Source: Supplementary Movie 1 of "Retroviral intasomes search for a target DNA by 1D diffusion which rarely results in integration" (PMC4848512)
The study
The authors use single-molecule imaging of purified components, with no cells, to follow how the intasome of prototype foamy virus (PFV), a complex of the viral integrase with viral DNA ends, interacts with a target DNA.

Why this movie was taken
It is the representative recording of wild-type intasomes with linear target DNA. A 24 kb piece of lambda DNA carries biotin at both ends and is stretched by flow and tied at both ends to a coated quartz surface. Intasomes carrying Cy3-labelled viral DNA (green) are added, the flow is stopped, and they are imaged by TIRF, which lights only the 200–250 nm nearest the surface. The DNA (red) is stained with Sytox orange after the recording, so the red is a static image laid over the movie; green over red can look yellow. The salt concentration for this movie is not stated. Single panel, 300 ms per frame, 619 frames, clock from 0.0 to 185.4 s. Scale bar 4 µm.

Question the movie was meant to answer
How do individual intasomes behave over time in relation to the linear target DNA?

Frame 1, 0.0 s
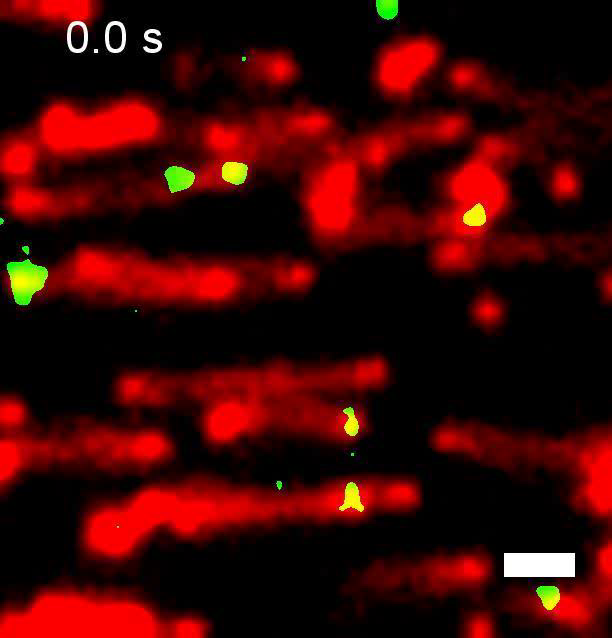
The PFV intasome is the machine that inserts retroviral DNA: from structural work, a tetramer of integrase holds two viral DNA ends and joins them to opposite strands of a target, 4 bp apart. The target must bend sharply to fit the active sites, and sequence preference is weak, so an intasome must find a usable site among thousands of base pairs. It could do so by colliding from solution, by hopping, or by staying in contact and diffusing along the helix, with thermal motion as the only drive. This experiment separates these by following Cy3 on the viral DNA beside tethered lambda DNA; integrase itself is unseen.

At the start, several intasomes already lie on or beside DNA: two on the second strand from the top, one on the lowest long strand toward its right end, one at the end of the short strand above it. Another, at the upper edge of the field, has no stained DNA beneath it and is probably stuck to the surface. The brightest signal, at the left end of the third strand, may be several complexes or an aggregate. Because the DNA map was stained afterwards, overlap shows proximity, not binding; movement along the DNA axis and dwell time will be the tests. Distances follow the scale bar, but several strands measure 15 to 18 µm while 24 kb spans only about 8 µm, so true distances may be roughly half.

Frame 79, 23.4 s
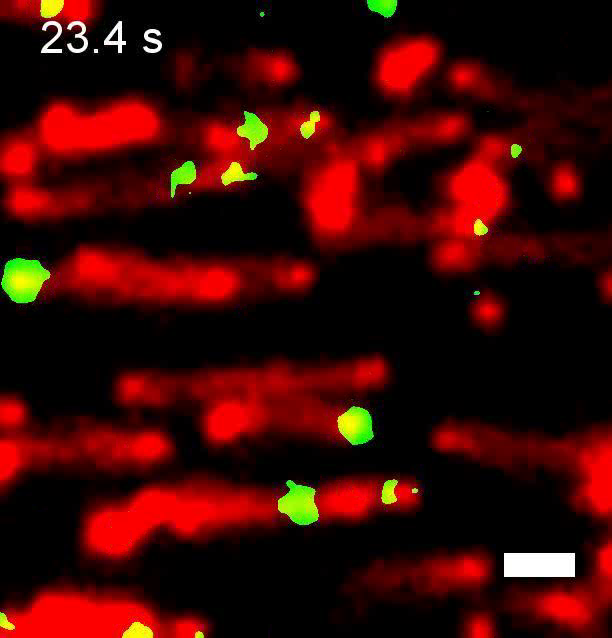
Several intasomes are moving along the DNA, probably by one-dimensional diffusion driven by thermal motion. On the second strand, the pair about 3 µm apart becomes one signal by 1.8 s and is two again, near the original positions, by 15.6 s. The likeliest reading is that one complex slid to within optical resolution of its neighbour and stayed close for some 12 s, with no lasting association. On the lowest long strand, several signals shift along the axis: between 15.6 and 19.2 s the brightest is displaced by about 3 µm, if it is the same complex. Back-and-forth displacement in still buffer argues against residual flow and against strand transfer, which would fix the viral DNA in place.

The signal at the upper edge stays put, as expected for an adsorbed complex. The bright one at the third strand's end also holds its place, but between 18.6 and 20.4 s a lobe slides a few micrometres inward along the DNA and rejoins it, so it probably holds more than one complex and at least one can move. A bright complex is newly present at the right end of the short strand at 19.2 s, probably from solution. Others appear or vanish, such as the one at lower right, lost by 7.2 s; dissociation, bleaching and excursions beyond the TIRF layer remain possible.

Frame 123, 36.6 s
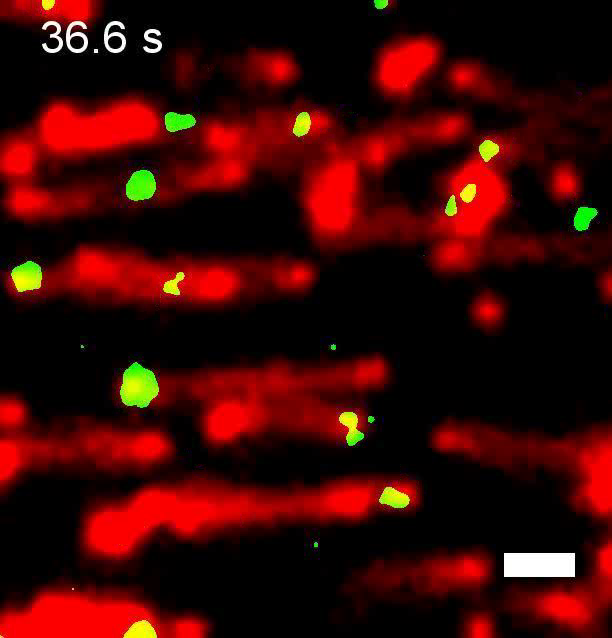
Intasomes keep searching the helix by thermally driven one-dimensional diffusion, and few settle. On the second strand from the top, one intasome wanders over a third of the strand's length by 32.4 s, then comes partway back. Its neighbour stays near the opposite end until it fades at about 34 s, so flow is an unlikely cause. On the top strand, a complex appears on the thick left part at 27.6 s, probably from solution, and begins to scan to the right. On the lowest long strand, a mid-strand intasome reverses direction, then is gone by 34.2 s while the one near the end remains.

From the bright signal at the third strand's end, a second complex pulls inward at 25.2 s, leaving a smaller signal behind, so at least one member of that cluster slides away. A bright complex farther along appears at 25.8 s while the departing one is still visible, so it is probably a separate landing; from 32 s it dims and drifts back toward the middle. The bright signal on the short strand vanishes at 30.0 s and a dimmer one returns in place by 31.2 s. The bright complex may have dissociated, uncovering a fainter one, or it may have blinked. At 36.0 s a bright complex appears at the left end of the fourth strand, just above the short one, probably from solution.

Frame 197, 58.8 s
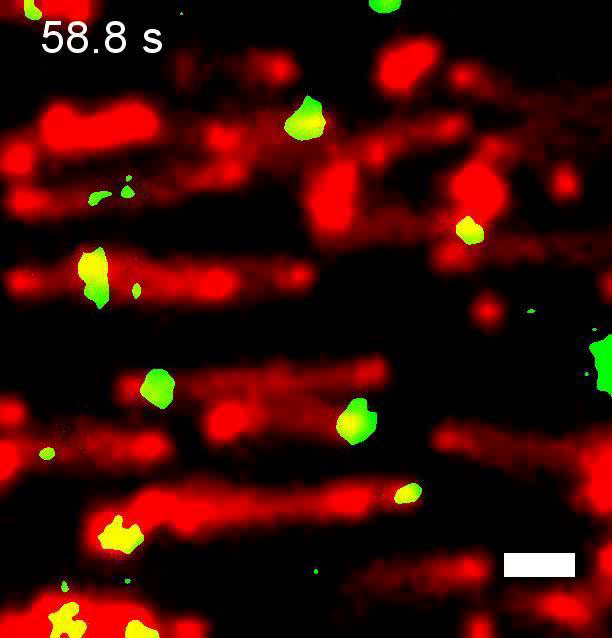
Individual intasomes keep scanning the helix, and the top strand shows the search most clearly. Its mobile complex drifts toward the left end by 44.4 s, reverses, and travels back until, at 58.8 s, only one enlarged signal remains at its neighbour's position. The signal there roughly doubles as they meet, which favours two complexes within optical resolution. The mobile one covers about three-fifths of the strand in 14 s, at an apparent diffusion coefficient near 0.4 µm²/s by the scale bar. This suggests loose, sequence-independent contact, in which most sites are passed without strand transfer. The neighbour has stayed within a fraction of a micrometre throughout, yet it jitters along the DNA more than the surface-stuck signal does, so it may be held at one site rather than adsorbed.

The bright cluster at the third strand's end disappears abruptly at 39.0 s, leaving only flickers. It had dimmed over the preceding 15 s, and its last part probably dissociated or bleached. The bright complex at the fourth strand's left end, by contrast, shifts about 1 µm inward by 58.8 s, so it is probably on the DNA. The intasome on the second strand only shuttles locally, so ranges differ between complexes. The one at the right end of the short strand disappears at 44.4 s, returns in place, and a brighter signal joins or replaces it at 57.6 s.

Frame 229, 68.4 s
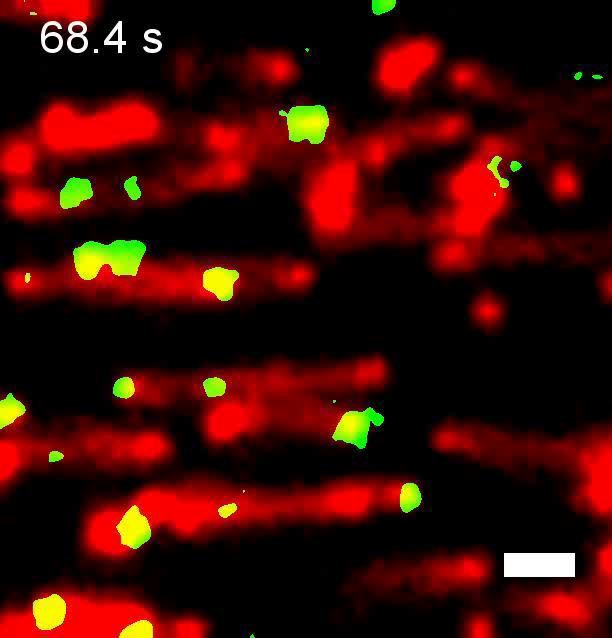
Intasomes that share a strand meet and separate, but for very different times. On the top strand, the two that converged by 58.8 s remain a single enlarged signal through 68.4 s, so this encounter lasts at least 10 s; the complexes may associate, or be held near the same site.

On the third strand, a bright complex lies close beside a smaller one from 58.8 s. They merge near 64 s, then by 64.8 s one separates and moves away, ending about 7 µm from its neighbour at 68.4 s. The fourth strand behaves alike: its single signal resolves into two by 60.6 s, the lobes merge at 61.2 and 63.6 s, and each time part again, the two ending about 5 µm apart. Displacement in both directions on one DNA fits independent thermal steps and argues against flow. With identical labels, the movie cannot show whether partners exchanged places.

A faint complex appears mid-strand on the lowest long DNA at 66.0 s and shifts within seconds, while the complexes at that strand's ends stay near them. Immobility could mean adsorption, end trapping or insertion. The bright signal on the short strand does not move beyond the jitter of the surface-stuck signal, so the same three readings apply there.

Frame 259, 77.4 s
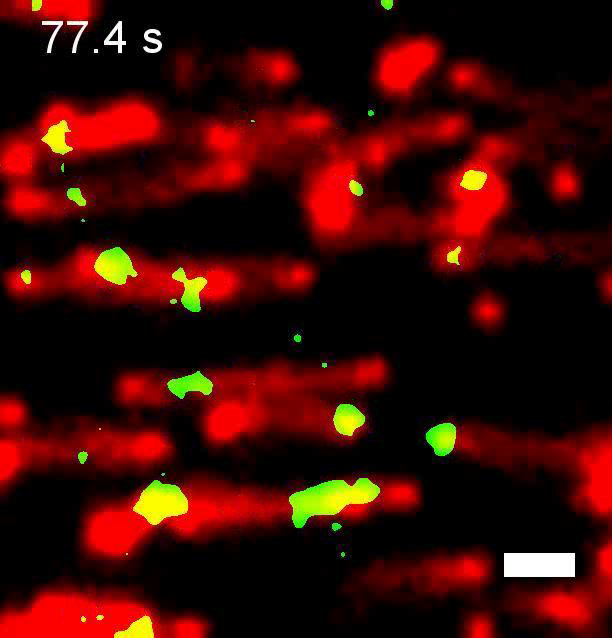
Intasomes near both ends of the lowest long strand are now scanning too. The one at the right-hand end steps inward from 69.6 s, covering roughly a seventh of the strand, and the one at the opposite end goes undetected at 71.4 s, then reappears farther in. Adsorption, lasting end trapping and insertion now look unlikely for these two, so a pause was only a pause.

The faint mid-strand complex apparently slides about a third of the strand's length to the right in 3 s, then turns back. A much brighter signal replaces it at 72.6 s, so a fresh landing is possible. From 72.6 s another complex separates from the left-hand signal and slides right until it meets the others at about 76.8 s; by 77.4 s they form one long signal.

On the top strand, the long encounter ends: the joint signal splits at 72.0 s, one complex slides left, and the other fades by about 74 s, through dissociation or bleaching. One partner therefore searched on after more than 13 s together. On the third strand, the mobile complex drifts back toward its brighter neighbour, nearly vanishing at 75.6 s before returning, so brief gaps are poor evidence of dissociation. On the fourth, two intasomes approach, become one signal by 74.4 s and begin to elongate by 77.4 s. A bright complex at the end of a strand farther right is visible only at 77.4 s.

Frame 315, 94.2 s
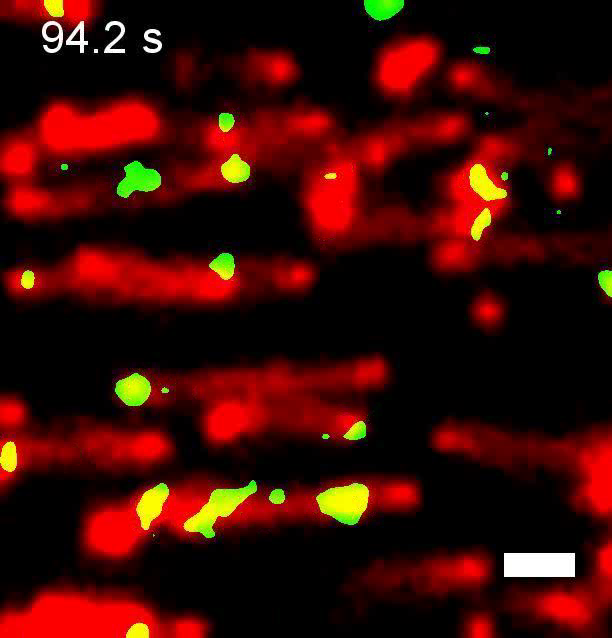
Intasomes are still diffusing along the helix, now with several sharing one DNA. On the lowest long strand, the two complexes that overlapped at 77.4 s are separate by 80.4 s. About five signals occupy the strand by 85.8 s and four remain at 94.2 s, with repeated contacts but no stable clump. The extra ones probably came from solution or from unresolved neighbours.

On the third strand, the wandering complex and its steadier neighbour converge by 80.4 s and reappear apart at 88.2 s, both displaced to the right. By 94.2 s one is lost or merged. The steadier partner therefore probably roams too, unless the two swapped.

The encounter on the fourth strand resolves into two at 79.2 s: a brighter complex slides back to the left end by about 82.8 s and lingers, while a faint one stays about 4 µm inward and flickers there. Given earlier end pauses, lingering need not mean insertion.

On the second strand, an intasome reaches the right end by about 83 s and stays, while another scans toward it. At 84.0 s a bright complex lands at the opposite end and slides inward, approaching the scanning one by 92 s, so fresh arrivals join the search by sliding away from where they land. The complex seen at a strand's end at 77.4 s is gone by 78.0 s, suggesting brief contact, though bleaching is possible.

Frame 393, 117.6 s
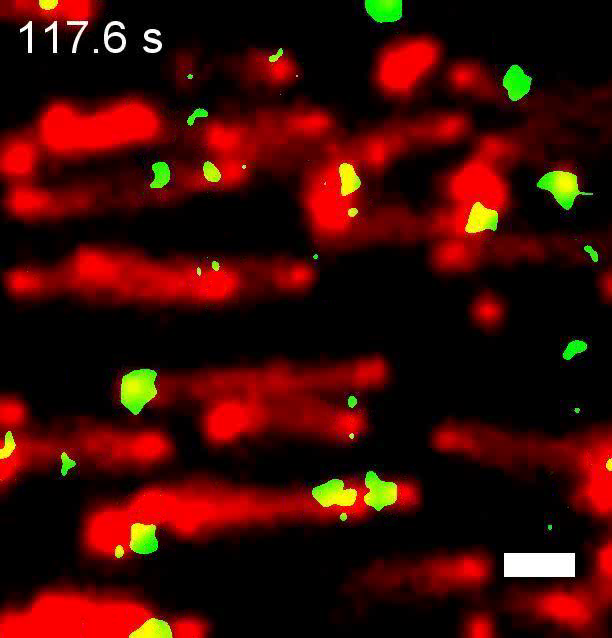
Intasomes on the lowest long strand keep redistributing by one-dimensional diffusion rather than accumulating where they meet. Only two mid-strand neighbours show at 98.4 s. They are one signal from about 100.8 to 103.2 s and part by 105.0 s, and complexes are again visible toward both ends. By 114.0 s the middle is empty and signals crowd toward the right, probably because mid-strand complexes slid there. At 117.6 s two are separate again, while the left-hand complex lies closer to the opposite end. These opposed displacements still argue against flow, though losses and landings could contribute.

On the third strand, one intasome brightens and stays within about 1 µm from 103 to 111 s. It then dims and steps about 2 µm left, returns partway right by 114.0 s, and is only specks at 117.6 s. The stillness was therefore probably a pause, not insertion, which should have fixed it. The bright complex at the fourth strand's left end holds its place to within about a micrometre, its small excursions lying along the DNA, as expected for a bound and not an adsorbed complex.

A new complex appears by 100.8 s at a compact DNA spot toward the right edge and remains through 117.6 s without detectable movement. It probably arrived from solution, but short or collapsed DNA would hide sliding, and adsorption or insertion is possible.

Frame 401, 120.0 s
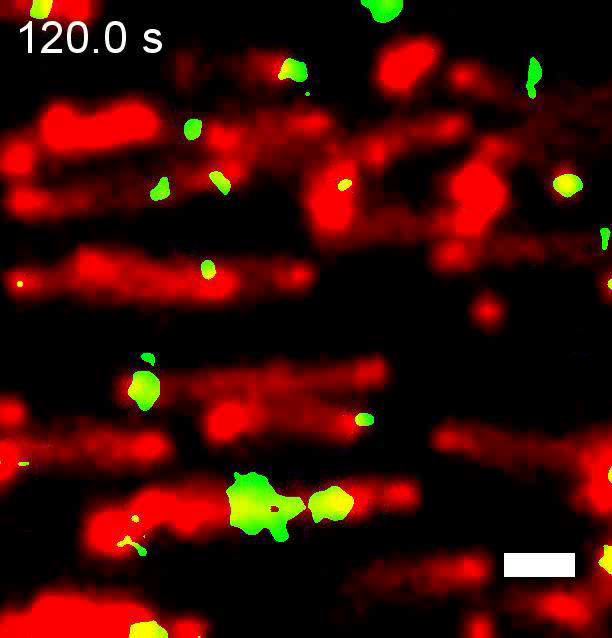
A bright new object probably joins the lowest long strand, on top of the continuing diffusion there. The two right-hand signals first part, the left one moving toward mid-strand while its neighbour stays near the right end, and by 119.4 s three modest signals are in view. At 120.0 s the leftmost is suddenly larger than any before it, wider than the strand, and the total signal on this part of the DNA has risen more than twofold within 0.6 s. Sliding of complexes already present cannot add that much Cy3, so a multi-intasome cluster or aggregate has probably landed from solution, although a sudden return of dim complexes to the TIRF layer is possible. PFV intasomes are known to aggregate through domains of their outer integrase subunits (PMC6333793). Complexes elsewhere show no common shift, so flow or drift is unlikely. The complex at the left end fades in place.

On the third strand, the complex that had dimmed to specks is back by 118.2 s, displaced by about a tenth of the strand, then steps right again, so it is still scanning. A signal on compact DNA at upper right is gone by 118.8 s; brief flashes there have come and gone before.

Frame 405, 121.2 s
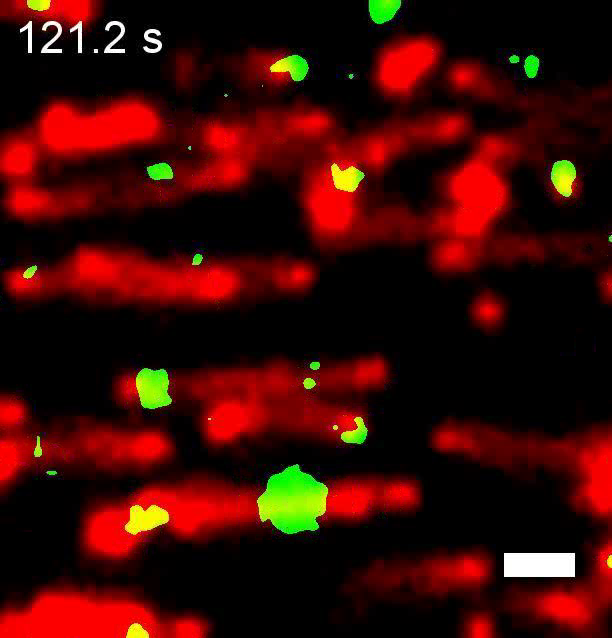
The newly arrived bright object and its right-hand neighbour on the lowest long strand run into each other, the expected outcome when several complexes diffuse along one DNA. Their signals bridge within 0.6 s, then become a single rounded one roughly midway between them by 121.2 s, so each probably moved inward by about a tenth of the strand. If so, even a multi-intasome cluster can move along DNA rather than only sticking where it lands. Opposite displacements on the same helix again argue against flow. Whether they touch or only lie within optical resolution is unknown; earlier pairs on this strand separated again.

The complex near that strand's left end, which had faded, recovers slightly farther inward, so it probably never dissociated and instead blinked or left the TIRF layer. The complex at the right end of the short strand likewise vanishes for one frame and returns. On the second strand, the right-hand of two complexes goes undetected; such gaps make its loss uncertain.

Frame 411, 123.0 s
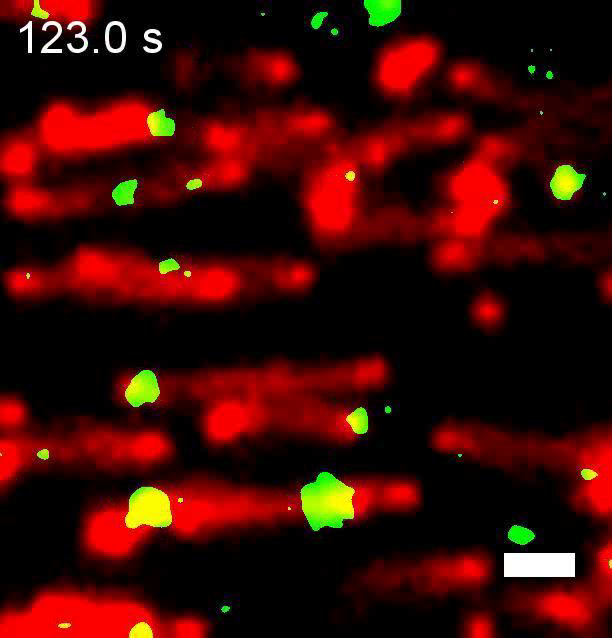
The bright object and its neighbour on the lowest long strand do not lock together on contact. Their joint signal stretches into two lobes by 121.8 s, then contracts into one by 123.0 s, its centre about a tenth of the strand farther right. Probably both are still taking independent thermal steps, repeatedly passing in and out of optical resolution. The contracted signal is also little more than half its earlier size, so loss or dimming of one member would equally shorten it and shift it rightward; the number of complexes is uncertain.

The intasome near that strand's left end brightens strongly but barely moves. It has probably come back deeper into the TIRF layer or recovered from blinking, or else a second complex has joined it.

On the second strand, two signals are visible again by 122.4 s and sit about 4 µm apart at 123.0 s. The missing partner therefore probably blinked or overlapped its neighbour, though a new landing is possible. The third strand's complex drifts left while the merged signal shifts right, which again argues against flow.

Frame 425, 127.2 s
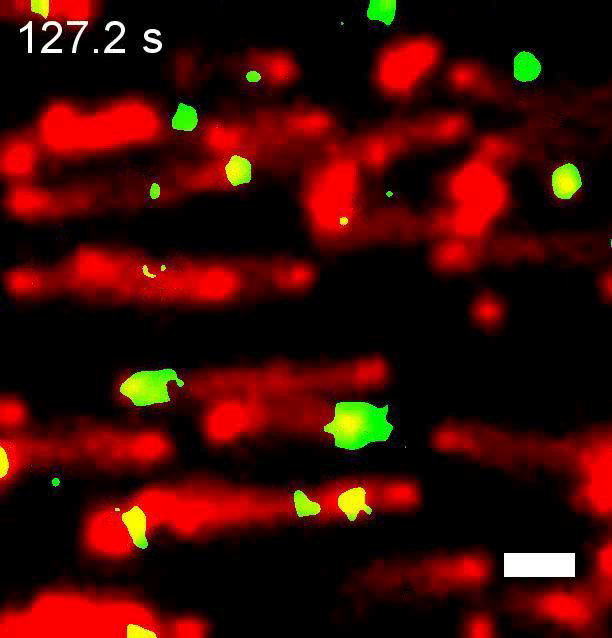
The bright object leaves the lowest long strand, probably for the short strand just above it. The joint signal stays large through 125.4 s. At 126.0 s only two small signals remain there, with about a fifth of the earlier signal area, and in the same 0.6 s a large signal replaces the small one at the right end of the short strand about 4 µm away. The simplest reading is a single multi-intasome cluster or aggregate that detaches as a unit and rebinds a neighbouring DNA through solution; with identical labels, an unrelated loss and landing cannot be excluded, but the timing would be a coincidence. Such strand-to-strand transfer is a second way to move, beside sliding. The two small signals left behind bridge at 126.6 s and part at 127.2 s, so these intasomes probably continue independent diffusion.

On the second strand, the right-hand intasome slides steadily to the right end, about a fifth of the strand's length, while its fainter partner stays well behind. The complex near the lowest strand's left end dims and shifts toward that end, so its earlier brightening was temporary. Opposed movements again argue against flow.

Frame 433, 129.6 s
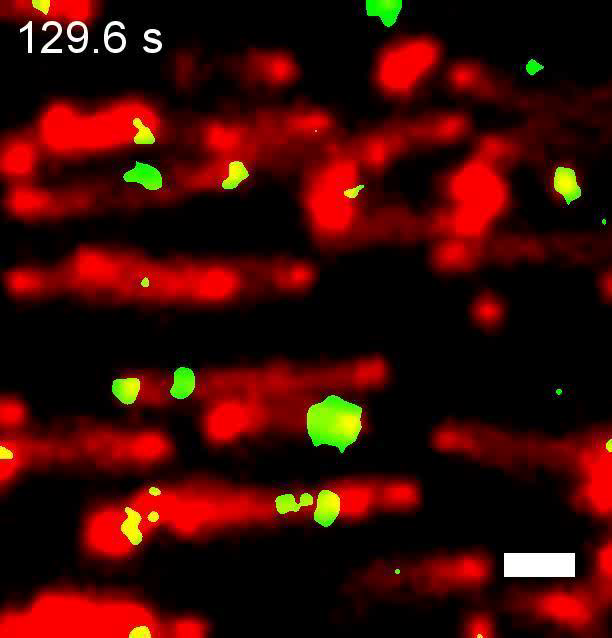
The bright signal at the fourth strand's left end, long in place, resolves into what are probably at least two intasomes, one of which diffuses inward along the DNA. The signal is two by 127.8 s, bridges at 128.4 s and becomes two separate, smaller ones about 3 µm apart by 129.6 s, one still at the end. This weakens a permanent aggregate and favours unresolved neighbours, though a landing beside a single complex could look similar.

The large signal on the short strand keeps its size while it steps back and forth, including about 1.7 µm inward between 129.0 and 129.6 s. The dimmer complexes seen earlier at this end barely moved, so the cluster is probably scanning or held loosely. On the lowest long strand, the pair merges at 128.4 s and separates again, displaced leftward. Flow could produce such a shared shift, but the inward-moving complex on the fourth strand goes the other way and others hold their places. The third strand's complex stays barely detectable, which leaves its fate open.

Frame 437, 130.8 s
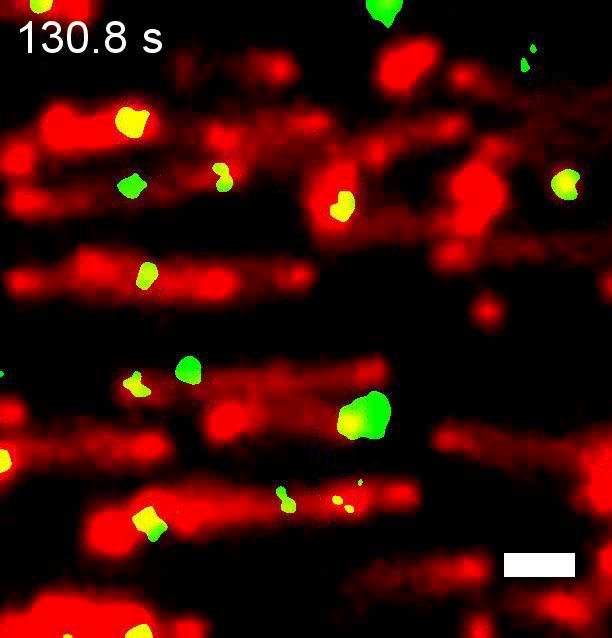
The bright complex, or cluster, on the short strand reverses its inward step and returns to the right end, about 1.7 µm over 1.2 s. Back-and-forth movement is what unbiased diffusion predicts. The signal becomes two-lobed as it moves, which favours several intasomes moving close together. Its outer lobe extends past the stained DNA, so motion of slack DNA, or of complexes only loosely held, could contribute.

On the third strand, the nearly lost complex brightens again at almost the same position. It therefore probably stayed bound, with the dimming due to blinking or a brief excursion away from the surface, although its renewed stillness again allows a pause. The inward member of the strand-end pair likewise fragments at 130.2 s and returns nearly in place, with the two still about 3 µm apart.

On the lowest long strand, the pair bridges again and separates, while the right-hand partner fades. Both second-strand complexes shift slightly left as the short-strand signal moves right, so a common flow is unlikely.

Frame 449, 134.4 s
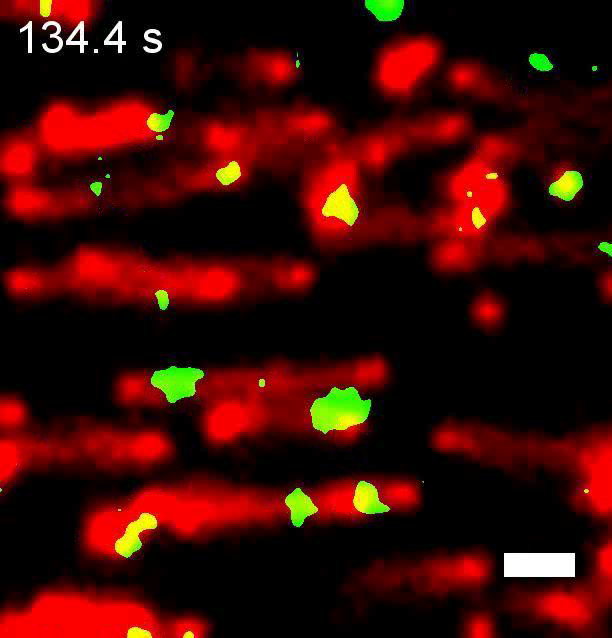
The two intasomes near the left end of the strand above the short one meet again, and the one at the DNA end probably gave up its position to do so. They begin about 3 µm apart, bridge at 132.0 to 132.6 s, and are a single signal by 133.2 s near the inward partner's position. That signal is small at first, so the end complex may instead have been lost; its swelling by 134.4 s favours two.

On the lowest long strand, the left-hand signal stretches toward the end and stays two-lobed, so a second intasome has probably separated from it, although fast sliding could smear one. The faded right-hand complex recovers within 0.6 s, so it had probably blinked or briefly left the TIRF layer.

The top strand's complex drifts about 1.5 µm right while the second strand's left-hand one moves about 2 µm left and dims, again opposing flow. The short strand's cluster steps back inward and remains large, which fits intasomes moving together or a compact aggregate.

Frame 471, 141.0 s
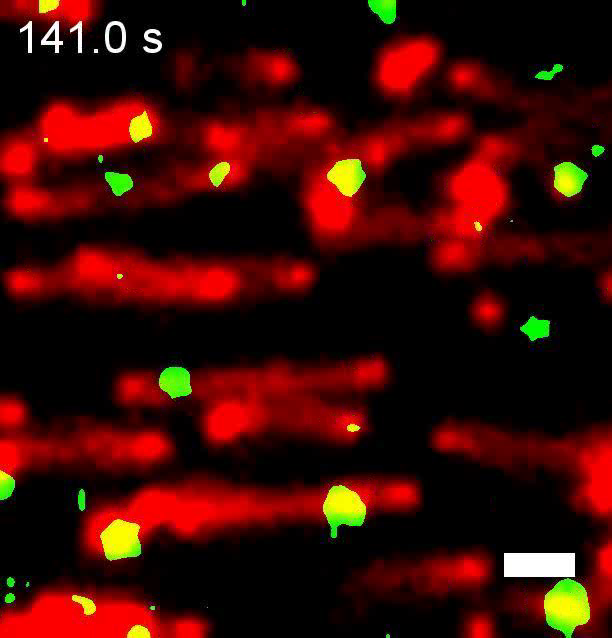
The bright cluster on the short strand detaches as a unit, ending a stay of about 10 s. It is still large at 135.6 s, but only specks remain at 136.2 s. Such abrupt loss favours a compact aggregate over independently held intasomes, since several dyes would rarely bleach together. The specks could be the small complex seen there before it arrived. At 136.8 s a similarly bright signal sits on a DNA spot about 16 µm away and stays until 141.0 s. With the earlier exchange between the lowest and short strands, this looks like one object moving from DNA to DNA, but crossing 16 µm within about a second would be fast for a large aggregate, so a separate landing remains a real alternative.

On the lowest long strand, the right-hand pair merges by 138.6 s, parts at 139.8 s and merges again by 141.0 s, another encounter without lasting association. The left-hand signal becomes compact from 138.0 s, so its two lobes have probably reconverged.

The third strand's complex shifts left by about 2.4 µm while dimming, so its recent stillness was probably a pause.

